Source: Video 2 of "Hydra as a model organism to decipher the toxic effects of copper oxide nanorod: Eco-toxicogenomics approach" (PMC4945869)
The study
The authors expose the freshwater polyp Hydra magnipapillata 105 to copper oxide nanorods in the culture medium and examine the whole animals, their cells and their molecules. One of the tests is a feeding assay, in which exposed and unexposed polyps are offered either live Artemia nauplii or reduced glutathione (GSH), a chemical feeding stimulus.

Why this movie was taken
From the text and file order, it is the positive control of the feeding assay: polyps not exposed to nanorods, with GSH (10 mM in the methods) added to the medium and no prey. There is no label in the frames to confirm this. Two polyps are seen in a single view through a stereo-zoom dissecting microscope, without any fluorescent marker or stain mentioned. Each polyp has a tubular body column, a mouth end surrounded by tentacles, and a basal disc at the other end. Frame interval, moment of GSH addition, magnification and scale are not given.

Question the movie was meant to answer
How, if at all, do the tentacles and body of unexposed polyps behave when GSH is in the medium?

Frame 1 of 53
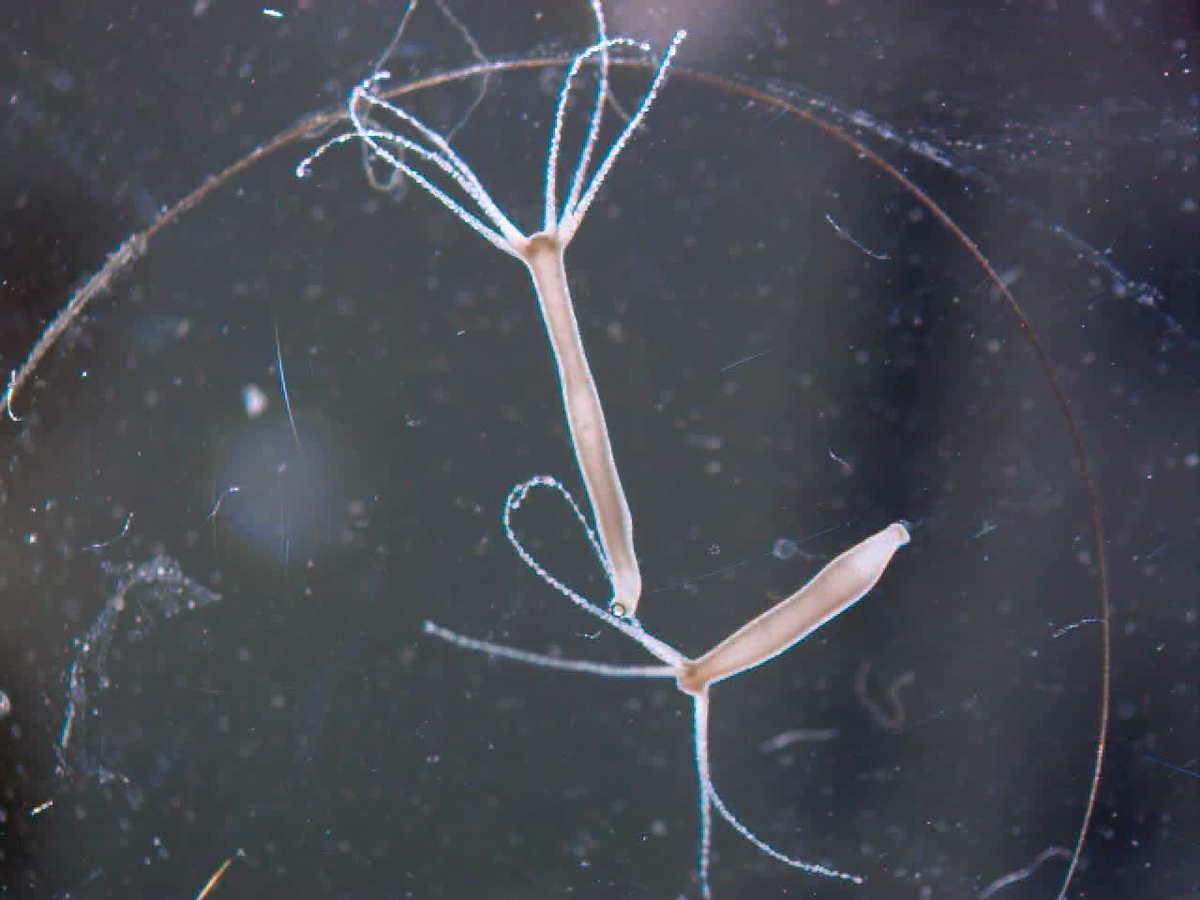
Each polyp is a two-layered epithelial tube around a gut cavity, closed by a basal disc at one end and topped at the other by a mouth cone (hypostome) ringed with tentacles. Known from other work, the epithelial cells are also the muscle: ectodermal fibres run lengthwise and shorten the animal, endodermal fibres run around it and narrow it, and a diffuse nerve net coordinates both. Prey pierced by stinging cells leaks glutathione, and in Hydra given glutathione alone the tentacles contract and move to the mouth (PMC4212090). Adding GSH without prey therefore tests whether the chemical cue alone can drive this programme in these animals.

At this moment both polyps look relaxed, with no feeding posture. Their tentacles reach far out from the head, beaded along their length, probably by the battery cells that house clustered stinging cells. One polyp holds its column long and slender; its neighbour is shorter and stouter, within the normal range of contraction. Two of the neighbour's tentacles overlap at their ends, so that together they outline a loop, and they pass close to the first polyp's foot, but no tentacle is folded over its own mouth, and neither mouth is visibly gaping. Low longitudinal muscle tone fits this extension. Whether GSH is already present cannot be told, so this is a starting posture, not a proven pre-stimulus baseline.

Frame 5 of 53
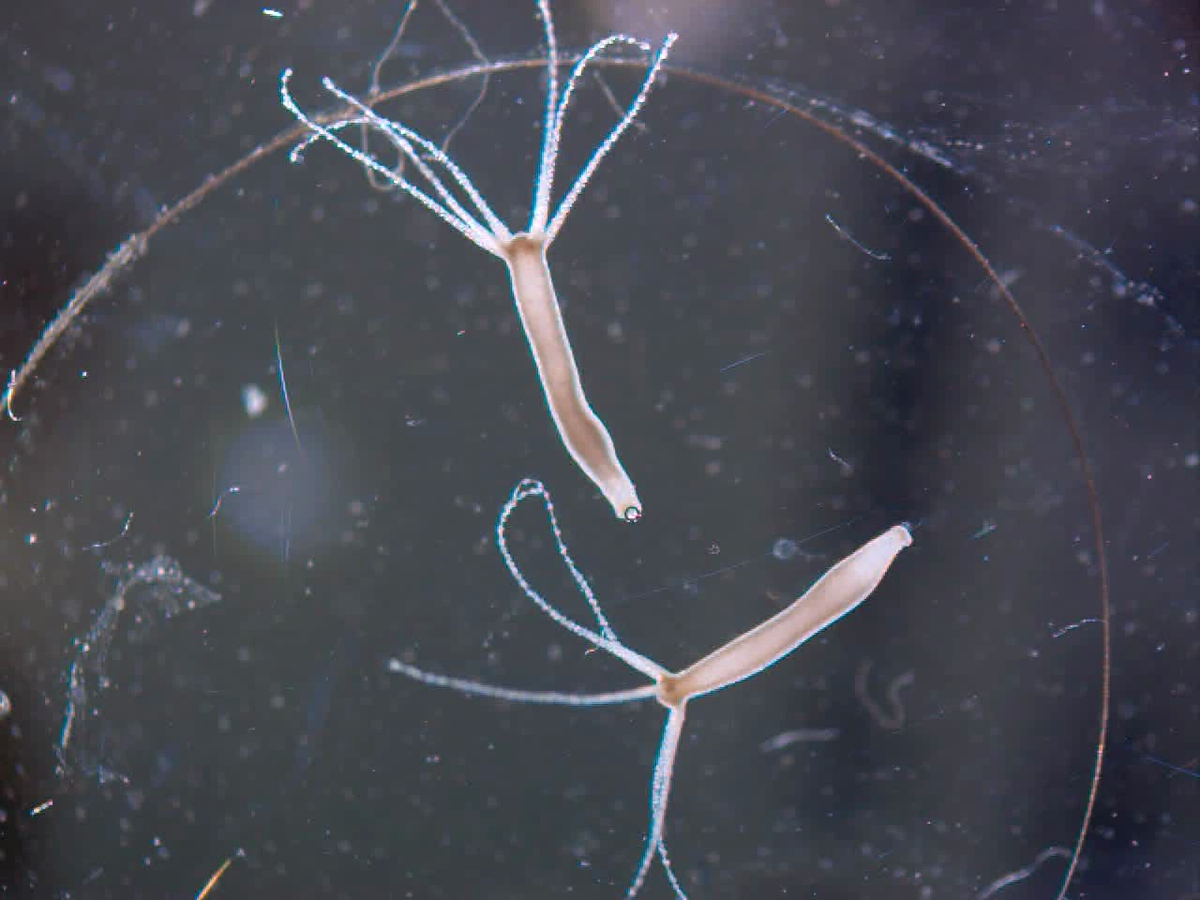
The polyp with the slender column has made a quick lengthwise contraction, losing about a quarter of its length and growing stouter, as a fluid-filled tube should when ectodermal fibres shorten it around a nearly constant volume. Most of the shortening came in one abrupt step, then the column largely held its new length. The foot travelled toward a nearly stationary head, so the basal disc was not firmly anchored; a small round body, perhaps a gas bubble, stayed stuck to it.

Its tentacles remain long and outspread, so this is not a feeding posture. In other work Hydra contracts spontaneously in nerve-driven bursts; touch from the neighbour's tentacle beside the foot is another possible trigger, and neither would require GSH.

Meanwhile the neighbour slowly lengthened and slimmed, its foot fixed while its head advanced and its tentacles drifted. Opposite changes in the same medium suggest individual rhythms rather than a shared chemical response.

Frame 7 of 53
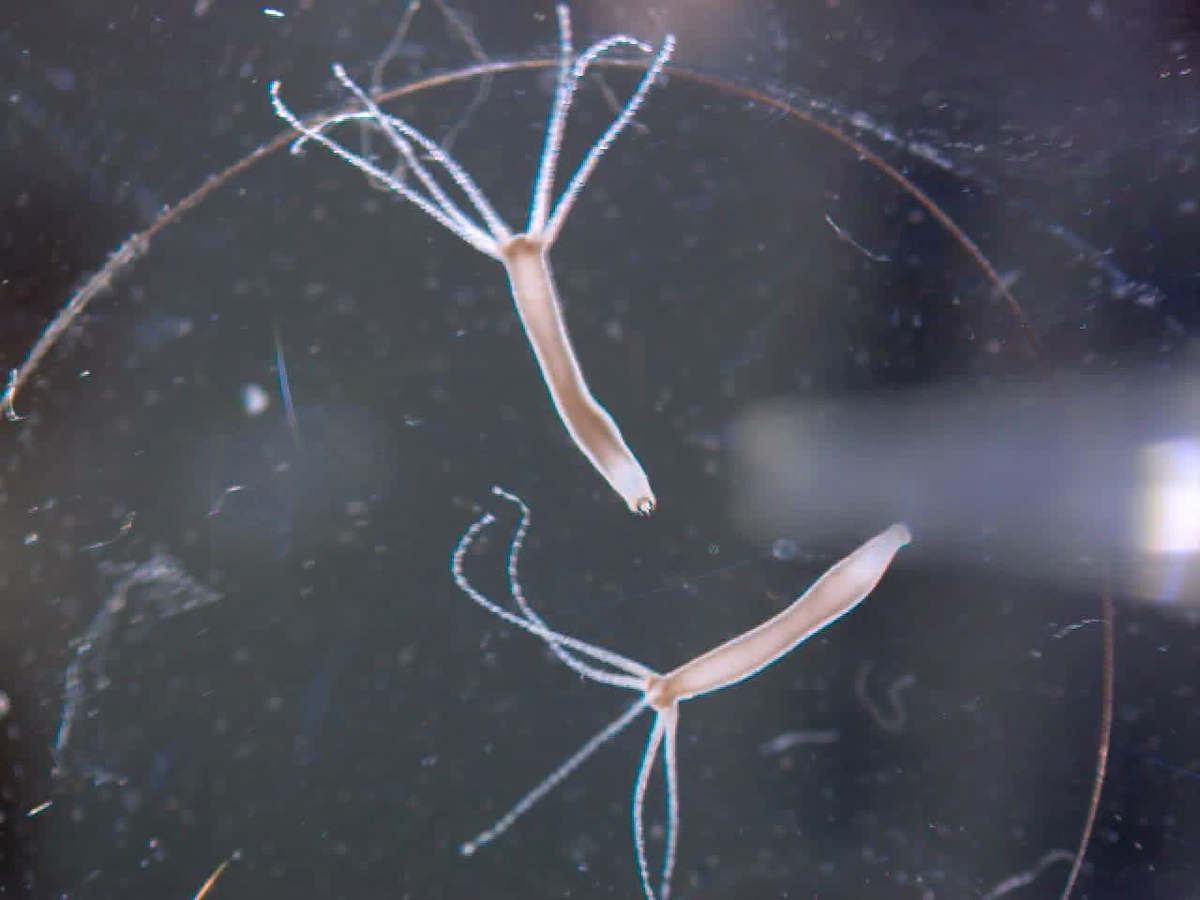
The polyps are probably meeting the GSH for the first time here. A pipette-like tip first dips into the medium off to one side of both animals, with suspended particles swirling around it, then passes out of focus between the two polyps' feet, closer to the slender polyp's. What it delivers is not labelled, but if this is the GSH addition, the earlier frames are the unstimulated baseline and the slender polyp's contraction was not a GSH response.

Neither animal has begun to feed. Both columns keep nearly their previous length, so neither the tip nor the flow has yet set off a contraction burst. The neighbour's tentacles stay put as the tip arrives, then swing to new angles while still extended, and its head shifts only slightly; the two tentacles whose ends overlapped now part. Flow dragging slack tentacles explains this best, although an early muscular response cannot be excluded. The other crown barely moves. No tentacle curls toward a mouth, perhaps because the stimulus has yet to reach the receptors or act through the nerve net.

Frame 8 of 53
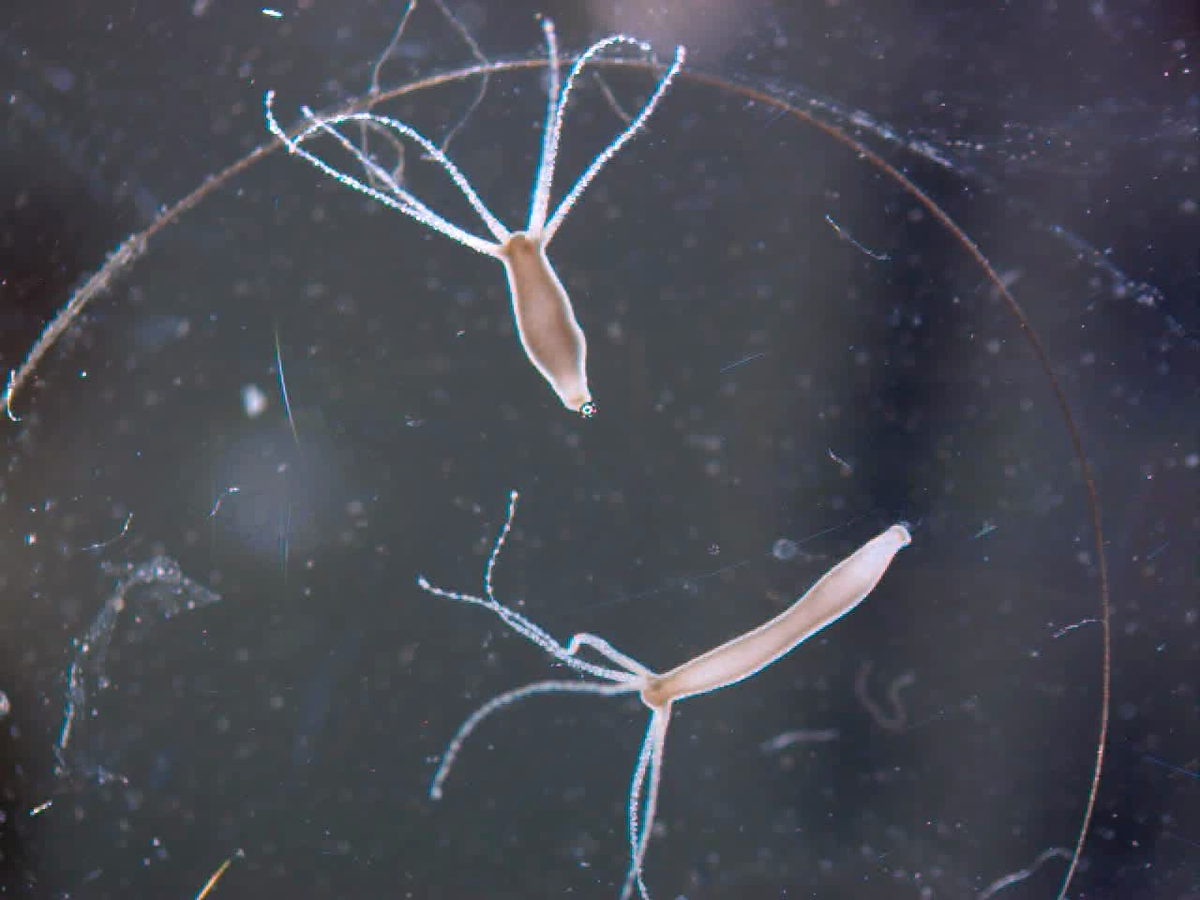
The slender polyp has fired another strong longitudinal contraction, losing about two fifths of its column length and swelling into a spindle as its ectodermal fibres squeeze a roughly constant volume. Again the unanchored foot is drawn up to a nearly still head. It follows directly on the pipette's passage beside this animal's foot, and in other work mechanical stimuli make Hydra contract (PMC8324302), so water disturbance is a good candidate; GSH is another. But the same animal contracted before the tip appeared, so a spontaneous burst remains possible. Its tentacles stay long and only shift in angle, so the column has contracted without a feeding posture.

The neighbour keeps its column length and foot position, but its tentacles behave differently: one now bends sharply near its base, and another, straight before, has swung and become curved. Such a local kink is hard to get from flow alone and suggests uneven contraction of the tentacle's own epithelial muscle. This may be the first tentacle response to GSH, but no tip has yet turned toward the mouth.

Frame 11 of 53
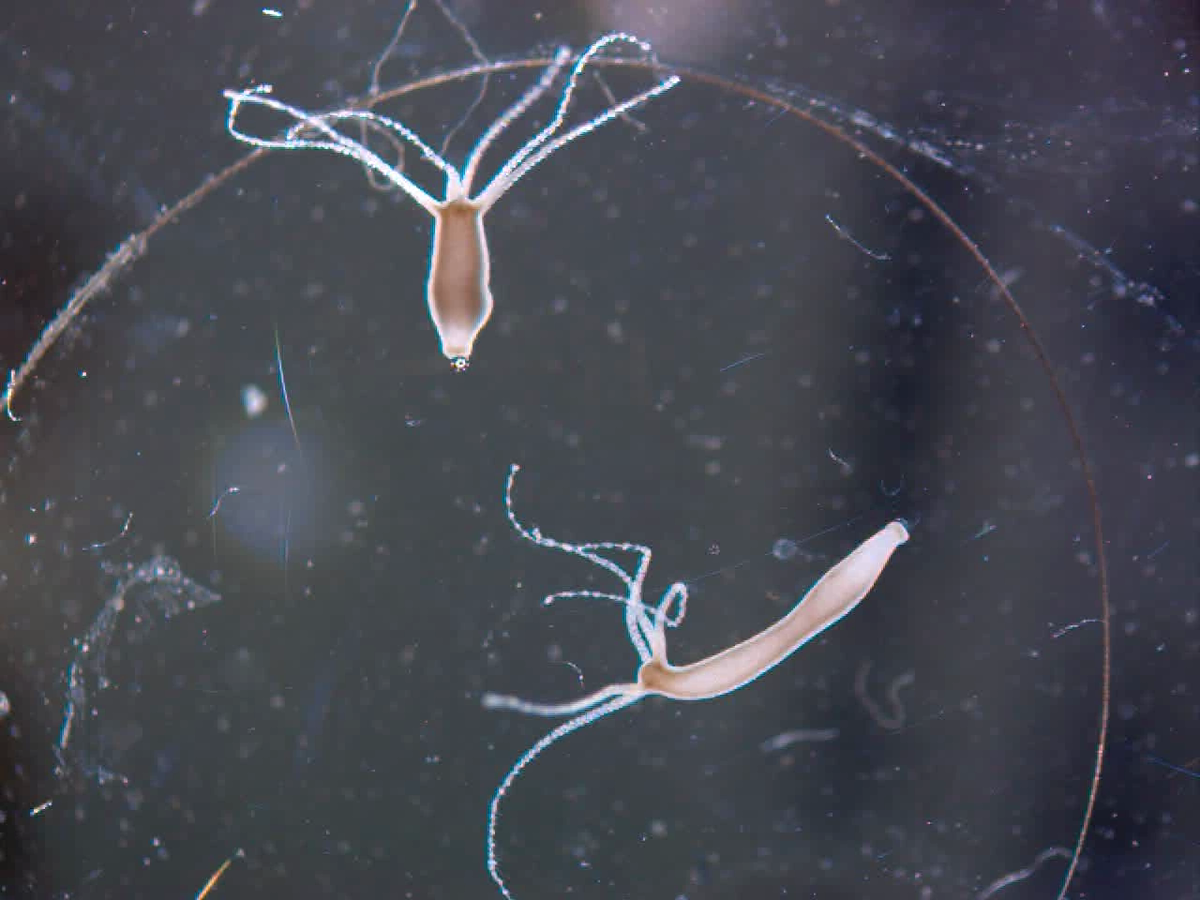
The neighbour's tentacles are now writhing, probably the opening phase of the GSH response. The base-kinked tentacle noted earlier bends more sharply over successive moments, and one tentacle ends up in a tight loop beside the head, while others fold or sweep to new angles. Different bends in tentacles sharing the same water, changing while the column keeps its length and the foot stays fixed, point to local contraction of tentacle epithelial muscle more than to flow. No tip clearly reaches the mouth, so coordinated feeding is not yet established.

The slender polyp first relaxes and re-extends by about a fifth, then abruptly shortens again by nearly a third as its whole body swings and its head moves toward its tentacle tips. Several tips stay close to where they were, so contracting tentacles may be hauling the loose animal forward, although water movement could also displace it. Its tentacles bow outward and one folds near its end, a possible early response, but the column's contraction still resembles its earlier bursts.

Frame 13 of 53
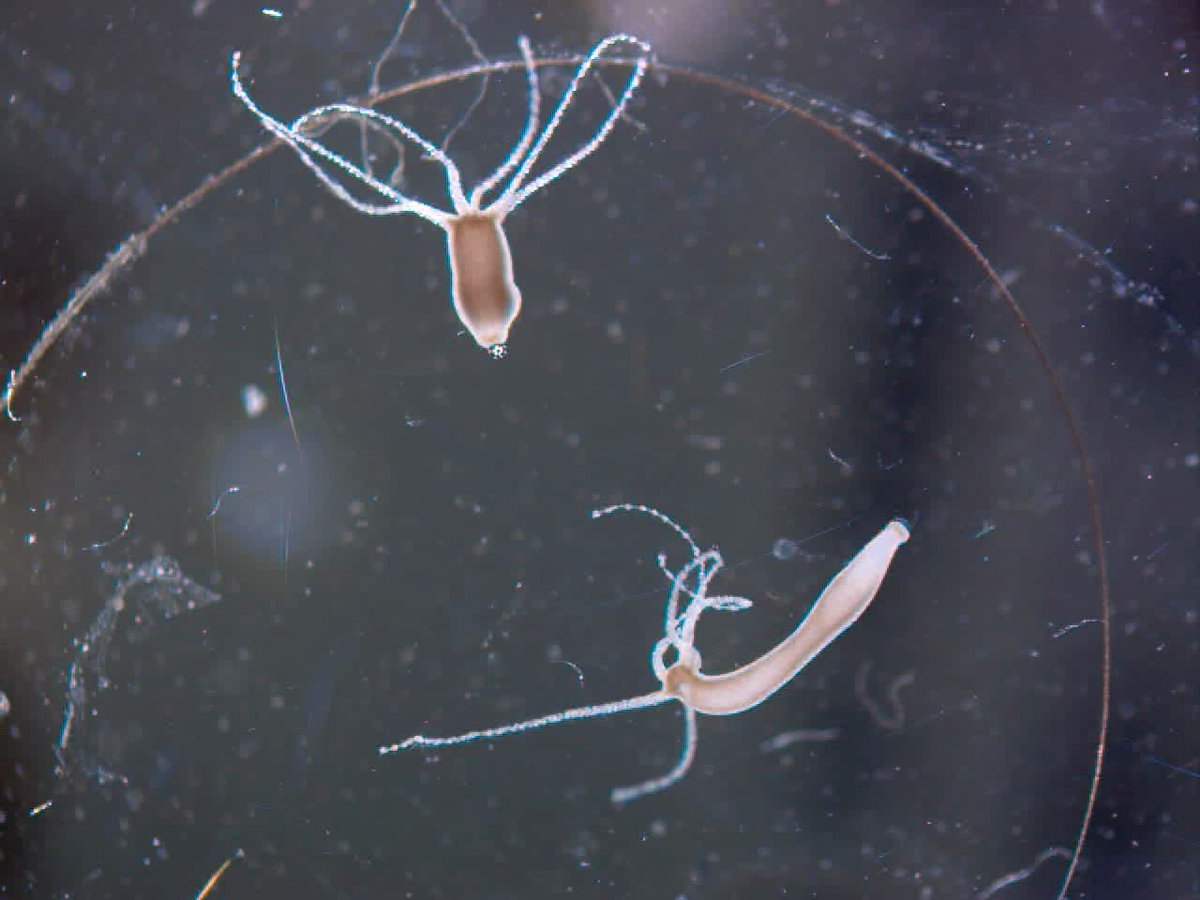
The neighbour's response to the probable GSH addition is strengthening, with several tentacles now coiling close to its head. The looser loops and bends of the previous note give way to a compact tangle, including a small ring right beside the hypostome, so parts of the tentacles come nearer the mouth. Uneven contraction of their epithelial muscle would produce this. Yet one tentacle stays long and straight, another swings beneath the head, and some tips still point outward, so the crown is not yet acting together. The anchored column only bends more and shortens slightly. Overlapping tentacles hide the mouth, so neither contact nor opening can be judged.

The slender polyp shortens by roughly another seventh and grows stubbier, to little more than a third of its starting length. Its tentacles bow further and one tip turns inward, but an earlier distal fold opens out, so its response remains weaker. Distance from the pipette does not obviously explain this: where the tip stirred the water, it was nearer the slender polyp's crown, and it later passed closer to that animal's foot. Uneven flow of the added fluid or differing individual sensitivity are better guesses.

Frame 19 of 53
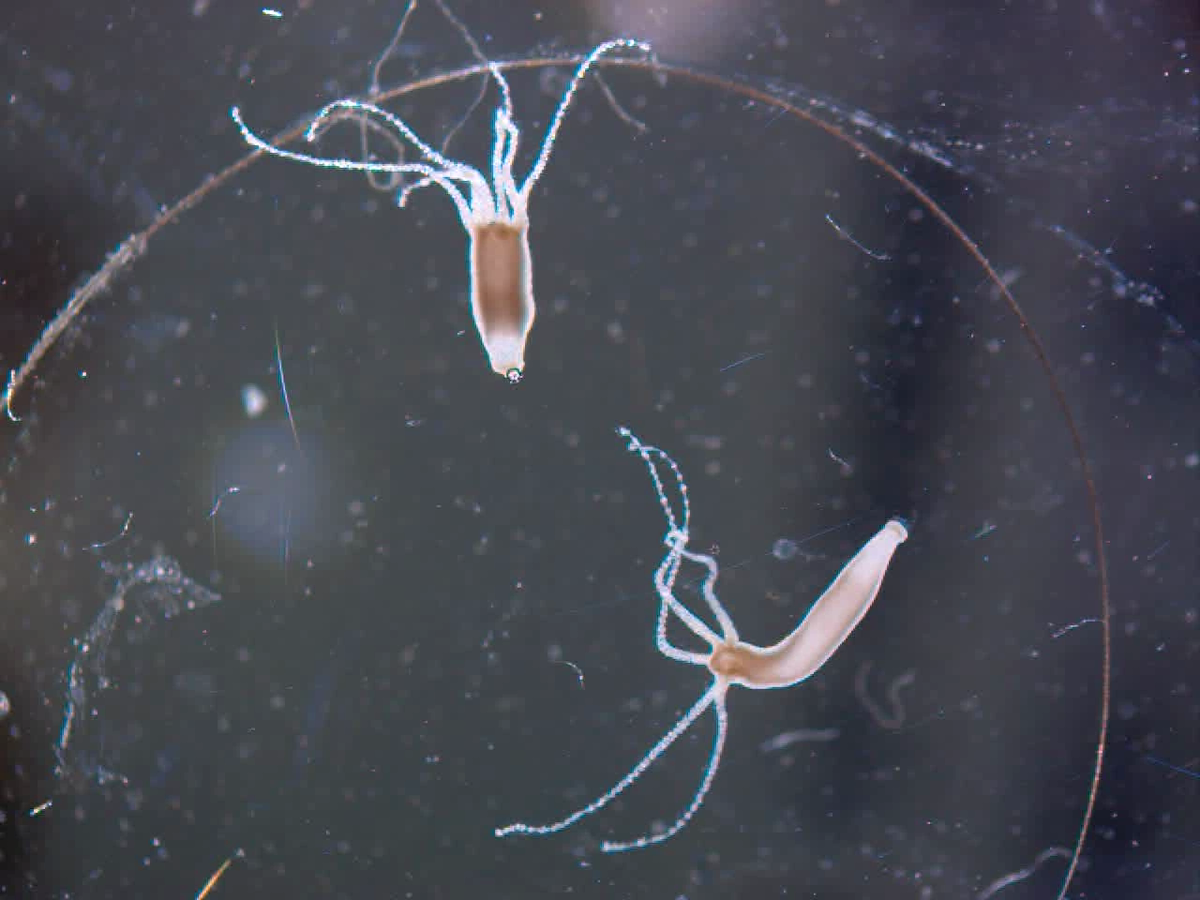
The once-slender polyp now joins in strongly: one tentacle curls into a loop at its base, others hook beside the head, and one sweeps back across the column before several fold close around the hypostome. Its weaker response was therefore probably a delay, which fits later arrival of GSH or a higher threshold. The folds then open and some tentacles straighten into a bundle above the head, so the inward bending is brief and not held at the mouth. Meanwhile its column lengthens slightly, so tentacle activity does not depend on a column contraction.

The neighbour's tangle loosens into longer, loosely crossing tentacles, while its two free ones swing and bend. Its column gradually shortens by about a fifth, drawing the head toward the fixed foot. Alternating contraction and relaxation of tentacle muscle fits writhing better than a steadily tightening feeding posture; fading of the stimulus is possible, but the other crown's activity argues against a general loss. Neither mouth visibly opens.

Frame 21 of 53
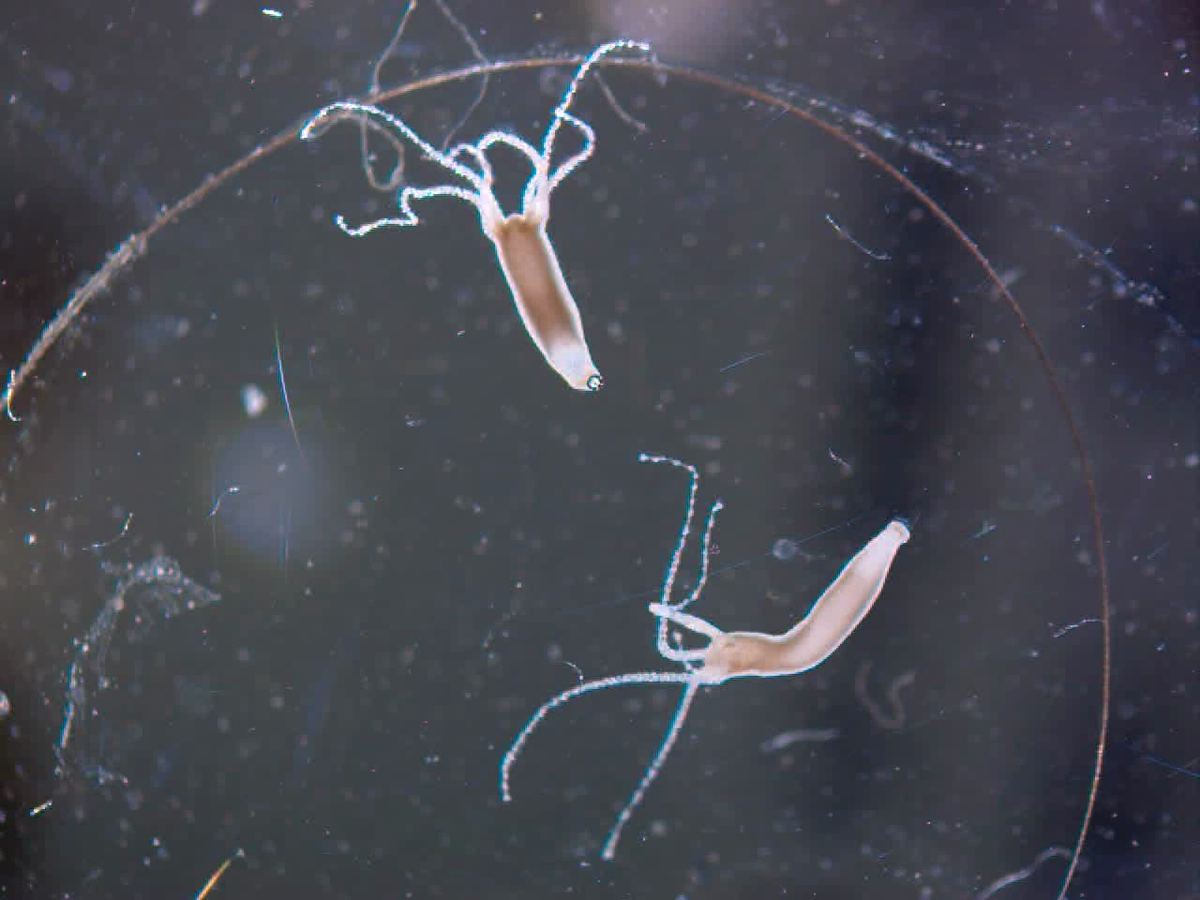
The once-slender polyp is writhing vigorously while its column muscle relaxes. The column lengthens by roughly a sixth and slims, continuing the recovery noted before, so tentacle contraction and column extension run together and need not share one motor command. The bundle above its head splits: one tentacle arches over the hypostome and another bows outward. A long tentacle first ripples, then folds into a sharp zigzag with its tip drawn much closer to the head, as uneven shortening of its epithelial muscle would produce. Two other tips barely move, perhaps because they adhere to the dish, and the loose foot swings sideways, probably levered by these unequal pulls.

The neighbour's crossed tentacles separate, one briefly crumpling near the head and then forming a hairpin, while its free pair converges and spreads again. Its foot stays fixed and its earlier shortening has largely paused. The continuing activity in both crowns weakens the idea of a fading stimulus, but no tip is held at a mouth and neither mouth visibly gapes.

